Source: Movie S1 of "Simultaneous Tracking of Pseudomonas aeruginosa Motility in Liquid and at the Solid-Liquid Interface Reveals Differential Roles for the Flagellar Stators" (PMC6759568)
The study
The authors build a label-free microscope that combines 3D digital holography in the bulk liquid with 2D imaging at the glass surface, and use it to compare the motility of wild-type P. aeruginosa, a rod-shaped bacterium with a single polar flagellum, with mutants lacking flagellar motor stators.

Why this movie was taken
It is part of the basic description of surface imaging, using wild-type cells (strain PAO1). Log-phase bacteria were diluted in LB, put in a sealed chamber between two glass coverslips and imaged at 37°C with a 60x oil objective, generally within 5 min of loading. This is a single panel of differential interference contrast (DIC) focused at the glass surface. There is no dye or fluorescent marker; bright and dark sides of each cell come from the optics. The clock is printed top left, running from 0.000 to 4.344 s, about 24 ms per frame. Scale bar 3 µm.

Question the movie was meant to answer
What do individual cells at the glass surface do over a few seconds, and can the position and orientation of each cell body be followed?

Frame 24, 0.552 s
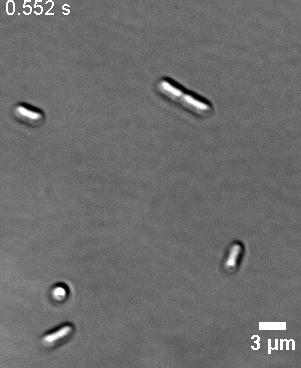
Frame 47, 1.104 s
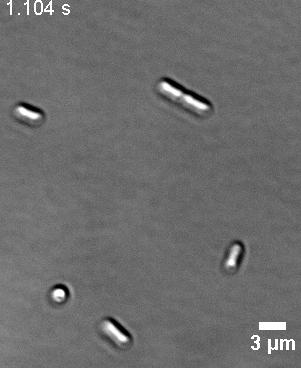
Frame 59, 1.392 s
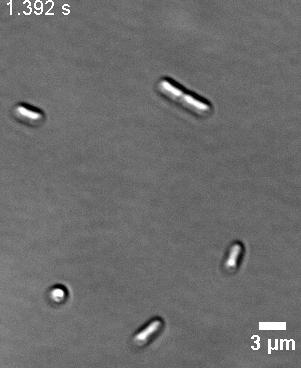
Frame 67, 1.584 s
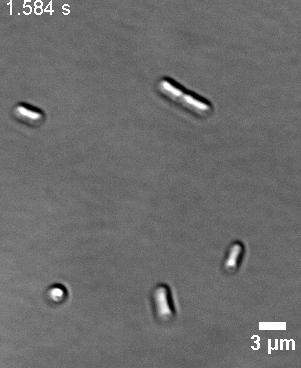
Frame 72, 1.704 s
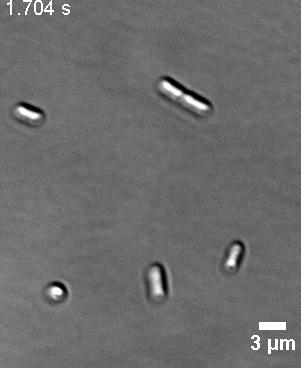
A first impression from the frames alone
The swimmer reverses its turning sense repeatedly while the same pole leads. Seen: the axis and path curve clockwise until about 1.10 s. Between frames 47 and 57 the heading swings roughly 100° counterclockwise, and it keeps turning that way until about 2.2 s. Between 2.62 and 2.81 s it wheels about 100° clockwise. The cell never visibly backs up. Established: a steady motor beside one wall favours one sense of curvature, and in a singly flagellated cell a motor switch normally swaps the leading pole. Inference: something other than an ordinary reversal resets the steering. Candidates are uneven pilus or body friction, a change in tilt, a reversal too brief for 24 ms sampling, or a flagellum that changes shape or wraps around the body. A wrapped swimming state has been described in other pseudomonads but cannot be seen here. Alternating arcs near glass are already known from another strain, so the unexplained part is the cause, not the arcs themselves.

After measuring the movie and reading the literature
A slow swimming bacterium weaves without backing up
One slow Pseudomonas cell at glass changed its turning direction four times in four seconds with the same end in front and no visible backing up; the weaving resembles a slow zigzag class already described near glass, and its cause cannot be seen here.

A rod with one polar flagellum swimming beside one wall should curve one way while its motor turns one way, and a motor switch should make it back up. The first reader saw a cell that seems to break this rule. Two tests that would settle why, filament imaging and many slow swimmers, cannot be run here: this is one cell for 4.2 seconds.

The behaviour is real in that cell. Tracking 176 frames gives heading arcs of +22, -47, +142, -127 and +126 degrees, changing sense near frames 21, 44, 88 and 125. Stationary cells jitter by less than half a pixel. Two corrections apply: the long counterclockwise turn ends near frame 88-90, and in the short windows quoted the path turns about 50 degrees while the body axis swings 80. No two-frame step is backward, and none of the four sense changes coincides with a stall. Brief stalls and one 0.13 um backward step do occur elsewhere. The same test finds both reversals in the paper's fast movie, S3, thinned to the same rate. Reversals shorter than one frame remain possible. S3's single fast cell does not show the alternation.

So the 'not an ordinary reversal' half of the interpretation stands, to 24 ms. The 'steering is reset' half is not supported. A two-state switch gives turning a memory, yet angular spread grows linearly with time to about 1 s, like a random walk with diffusion near 1.15 rad2/s, which easily makes arcs this large. Clean alternating arcs are disfavoured (P=0.016 or less), but a switch mixed with strong noise is not (P=0.13-0.27). The angular noise is about fifteen times my thermal estimate, so something jostles the cell. Friction with glass is my preferred cause by inference only: apparent tilt did not track turning. Wrapping of the filament, now described in P. aeruginosa at pull-to-push transitions, is possible but unseen.

The source paper draws this path in Fig. 2C, notes that the body follows it, and names such swimming 'rambling'; this cell's 17.1 um/s and K_MSD of 1.78 fit its table. It gives no curvature sense in the parts I read. Golovkine et al. 2016 do: slow Class 1 swimmers on glass make tight zigzags of alternating arcs, with or without pili, not fully explained by hydrodynamics. The alternating arcs are thus a known class. What is left is small: in one cell, the zigzag needed no visible exchange of the leading end.

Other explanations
1. Discrete steering state flipping between clockwise and counterclockwise (about 15%). A clean version with thermal noise and 9 deg wobble predicts increment correlation 0.55-0.58, observed 0.27 (P=0.016 and 0.002). Versions with strong angular noise are not excluded (P=0.13 at D=0.5, 0.27 at D=0.9). 
2. Wrapped flagellum (about 15%). For: reported in P. aeruginosa, slow, broad turning angles peaking near 90 deg (review PMC13584743). Against: described in pull-to-push transitions, and no such transition is seen in 4.2 s. Filament invisible, so untested. 
3. Ordinary reversals too brief for 24 ms sampling (about 10%). Stalls exist but 0 of 4 sense changes coincide with one. 
4. Hydrodynamic circling beside one wall as sole cause (under 3%): predicts one sense per motor direction; the published mean radius of 14.6 um quoted in PMC5155295 exceeds the 3-5 um minimum radii of the large arcs. 
5. Aliased body wobble (rejected as sole cause): it would alter the axis, but the centroid path bends too; it may enlarge the short axis swings. 
6. Deflection by other cells (about 2%): centres stay roughly 5-11 um apart at the 21, 44, 88 and 118 turns (positions); not tested further.

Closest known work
Nearest: PMC5155295 (opened), Golovkine 2016, P. aeruginosa strain CHA on glass and cells. Class 1 swimmers (<20 um/s) show 'alternating short and highly curved CW and CCW sections... tight zigzag paths', most probable transitions CW<->CCW. The class persists without pili on glass (12-13%); the authors say hydrodynamics cannot fully explain it and suggest added friction. Same: speed, tight alternating arcs, glass, log-phase LB-grown cells. Differs: centroid tracks only, strain CHA not PAO1; frequent pauses reported, where here there are only one-frame near-stalls. Left as new: body-axis and leading-pole evidence in 1 cell, and the memory test. 
PMC6759568 (source, opened): rambling and Fig. 2C path. 
PMC13584743 (opened at keyword passages): review of the wrap state in P. aeruginosa, so wrapping is not limited to other pseudomonads. 
PMC4438609, PMC3909247, PMC7820011, PMC4817248, PMC13188907: seen only as search abstracts; those excerpts do not mention same-pole alternation, but the papers were not read. The original P. aeruginosa wrap-mode paper was not found in the open search.

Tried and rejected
Frame duplication (none) and stage drift (0.3 px or less). Aliased wobble: residual axis spectrum peaks near 5-6 Hz with 10-13% of power each, but the path itself bends. Tilt as driver: r=-0.07, P=0.61, although the cell looks short and end-up near frames 101-105. Body-roll frequency from S3: binarised shape too noisy (axis wobble 31 deg rms). The first S3 tracking attempt locked onto a fixed object near the scale bar and was redone; the first S5 angle measurement failed and was redone in a check. Mirror check of Fig. 2C: a rotation, not a mirror image, of the movie by position and turn order; absolute handedness as seen from the liquid cannot be fixed.

